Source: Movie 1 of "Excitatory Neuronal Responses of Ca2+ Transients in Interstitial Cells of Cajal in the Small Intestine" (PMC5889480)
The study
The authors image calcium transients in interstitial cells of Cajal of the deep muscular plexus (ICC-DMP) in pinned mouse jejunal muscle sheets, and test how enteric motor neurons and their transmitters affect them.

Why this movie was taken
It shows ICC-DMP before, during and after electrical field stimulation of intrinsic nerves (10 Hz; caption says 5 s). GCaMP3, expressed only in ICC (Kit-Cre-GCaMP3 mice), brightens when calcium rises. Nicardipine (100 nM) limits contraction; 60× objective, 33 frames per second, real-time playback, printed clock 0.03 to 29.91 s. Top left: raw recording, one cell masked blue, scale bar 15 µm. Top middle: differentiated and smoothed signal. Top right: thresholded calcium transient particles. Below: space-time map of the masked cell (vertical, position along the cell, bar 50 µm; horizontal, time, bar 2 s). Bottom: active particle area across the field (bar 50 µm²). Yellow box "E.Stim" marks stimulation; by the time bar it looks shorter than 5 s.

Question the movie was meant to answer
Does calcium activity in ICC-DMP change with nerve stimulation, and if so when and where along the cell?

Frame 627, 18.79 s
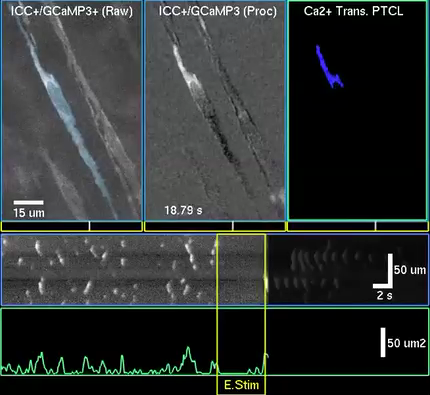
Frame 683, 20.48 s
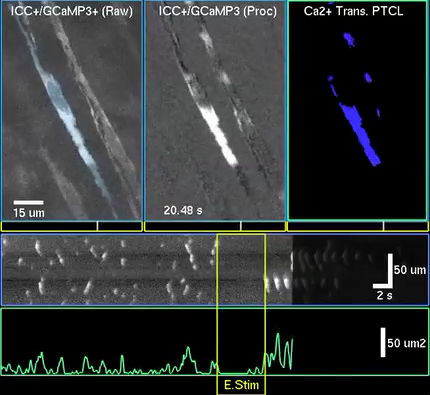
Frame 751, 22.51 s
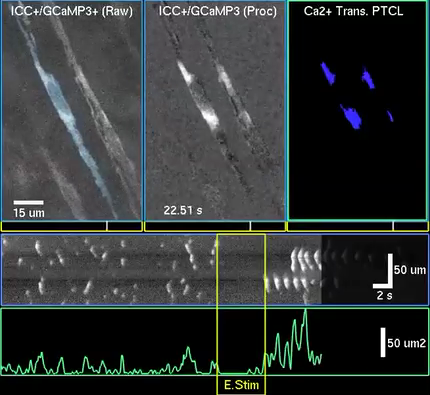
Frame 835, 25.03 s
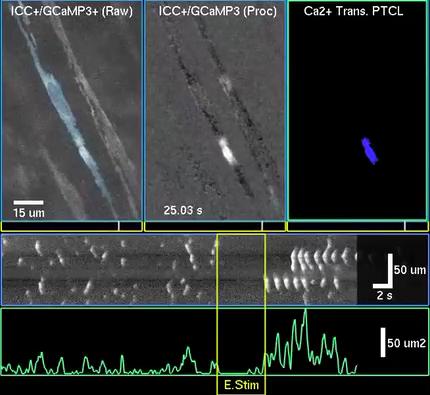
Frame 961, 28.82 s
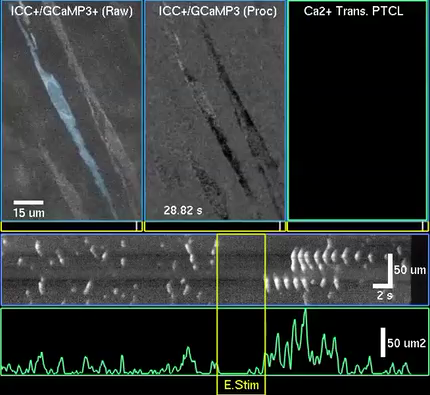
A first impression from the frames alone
Two processes of one cell run similar-length trains of calcium release about 2 s out of step. Seen: the process that recovers first fires repeatedly from about 18.4 to 23.5 s. The opposite process is silent until about 20.4 s, then fires until about 25.9 s. Each train lasts roughly 5 s by the clock, so the second looks like a delayed copy of the first rather than a shorter tail of it. Inference: a single cell-wide signal (voltage, or transmitter clearing uniformly) should start and stop both ends together. A matched duration with shifted onset suggests each process has its own inhibition-release time and its own fixed-length excitable programme, set by local innervation, receptors or stores.

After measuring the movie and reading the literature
Two ends of one gut cell fire staggered
After nerve stimulation silences one interstitial cell in the gut wall, one end resumes calcium firing about two seconds before the other; such site-by-site recovery is already published, and the claimed matching length of the two trains holds in only 8 of 30 ways of measuring it.

The claim that needed testing most, that the two trains have matching length, fails. Over 30 combinations of detection threshold and train-ending gap they agree within 0.6 s in 8; a second sub-site of the late process agrees with the early site in 3. The first reader's 5 s equality exists, but only with sensitive detection and gaps of 0.9-1.0 s. Cause could not be tested: there are no repeat trials, no local stimulation and no nerve labelling.

What is seen is staggered recovery in one trial of one cell. Stimulating the gut's nerves first silences calcium release in these interstitial cells, then provokes it. The pole beside the nucleus and the upper process resume at 18.63 s, the lower process at 20.55 s. Between them the late process stays in noise, then jumps 44 grey levels. Three of three sites measured on the neighbouring strand are staggered as well.

The likeliest account, inferred, is that release sites escape inhibition separately. This is published: PMC5900014 reports site delays of 3.8 ± 1.8 s, range 0.2-9.9 s, and explains them by local receptors, innervation and release machinery. A 1.9 s difference is ordinary within that spread.

One measurement complicates this. Across six sites, onset follows the site's last pre-stimulus event (r = 0.85), and silence since that event is less variable than onset (SD 0.60 v 1.08 s). Time since last release could therefore help set the delay. The link is fragile: counting one smaller event cuts r to about 0.5, and in Fig 1C sites with silences of about 4.6 to 7.2 s resume nearly together. I keep it as a rival at about 20%.

The movie itself needs caution. Fig 5B is the same recording: 18 fitted events match to 0.03 s, 12 of 13 unfitted events match within 0.06 s, and the Fig 5A control fits three times worse. Fig 5B is labelled atropine; the movie caption mentions none. The movie's 2 s bar spans 1.32 clock seconds, and its stimulus box differs from the figure's, so whether the first train starts during or after stimulation depends on which is right. In Fig 5A the upper row leads; if it is the same cell, which is not shown, the order is not fixed.

Conclusion: real but ordinary staggered recovery, already known and plotted in the source. Equal length depends on how trains are measured. The by-product is a mismatch in drug label and time scale between Movie 1 and Fig 5B.

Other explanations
1) Fixed-length programme per process (first reader), about 5%. For: 8 of 30 settings agree. Against: 22 of 30 do not; sub-site agrees in 3 of 30; length SD over six sites (1.2-1.9 s) is not below onset SD (1.1 s).
2) Time since last release (store refilling or refractoriness), about 20%, and it can act together with local escape. For: silences of 5.82, 6.90, 5.64, 4.86, 5.94, 5.82 s, so 4 of 6 sites lie at 5.6-5.9 s, including both main sites. Against: fragile. A smaller event at 13.71 s in the first neighbour site, if counted, cuts its silence to 3.7 s and r to about 0.5 (hand calculation). In Fig 1C the three sites resume within about 0.5 s of each other although their silences are about 4.6, 7.2 and 6.6 s (eye-read). Silence exceeded the longest pre-stimulus gap at 5 of 6 sites, so ordinary gaps alone do not explain it.
3) Common end of excitation, about 10% as a contributor. For: several sites have a last strong event at 23.3-23.6 s. Against: late process fires to 26-28 s; offset SD 1.6-2.4 s exceeds onset SD.
4) Rows are two overlapping cells, about 5%: the authors mask one cell with the nucleus between the sites; optics cannot exclude it.
5) Display artefact: excluded by the raw panel.
6) Drug or trial effect on order, cannot be judged: this map is labelled atropine in Fig 5B, while in the paired control (Fig 5A) the upper row leads, about 4.0 v 4.7 s after stimulus onset. If it is the same cell (not shown), order reversed between trials, the first reader's own refuting outcome, but drug and trial are confounded.

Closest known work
PMC5900014 (opened), the nearest: same group, tissue, sensor and stimulus. Same: sites within one ICC-DMP escape inhibition at different times; attributed to site composition, innervation density and receptors; used to argue site independence and lack of voltage control. Left as new: only a comparison of train lengths between processes, which fails here, and the link of onset to time since last release, which is untested beyond six sites.
PMC5889480 (source, opened): plots this recording in Fig 5B.
PMC6416298 and PMC7806270 (colon ICC): search abstracts only, not opened.

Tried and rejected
Duplicate frames: none. Fixed train length: 8 of 30 settings. Common end near 23.5 s: suggested by a check, lost in the gap sweep. Stable phase-locking of the trains: lags drift 0.54, 0.36, 0.18, 0.24, 0.12, 0.72 s, so not shown. Time since last release: first dismissed by me, then tested and found to correlate; kept as a live rival. Figure files were not in the sandbox, so figure positions are eye-read. Not runnable: repeat trials, local uncaging, drug block, nerve labelling.

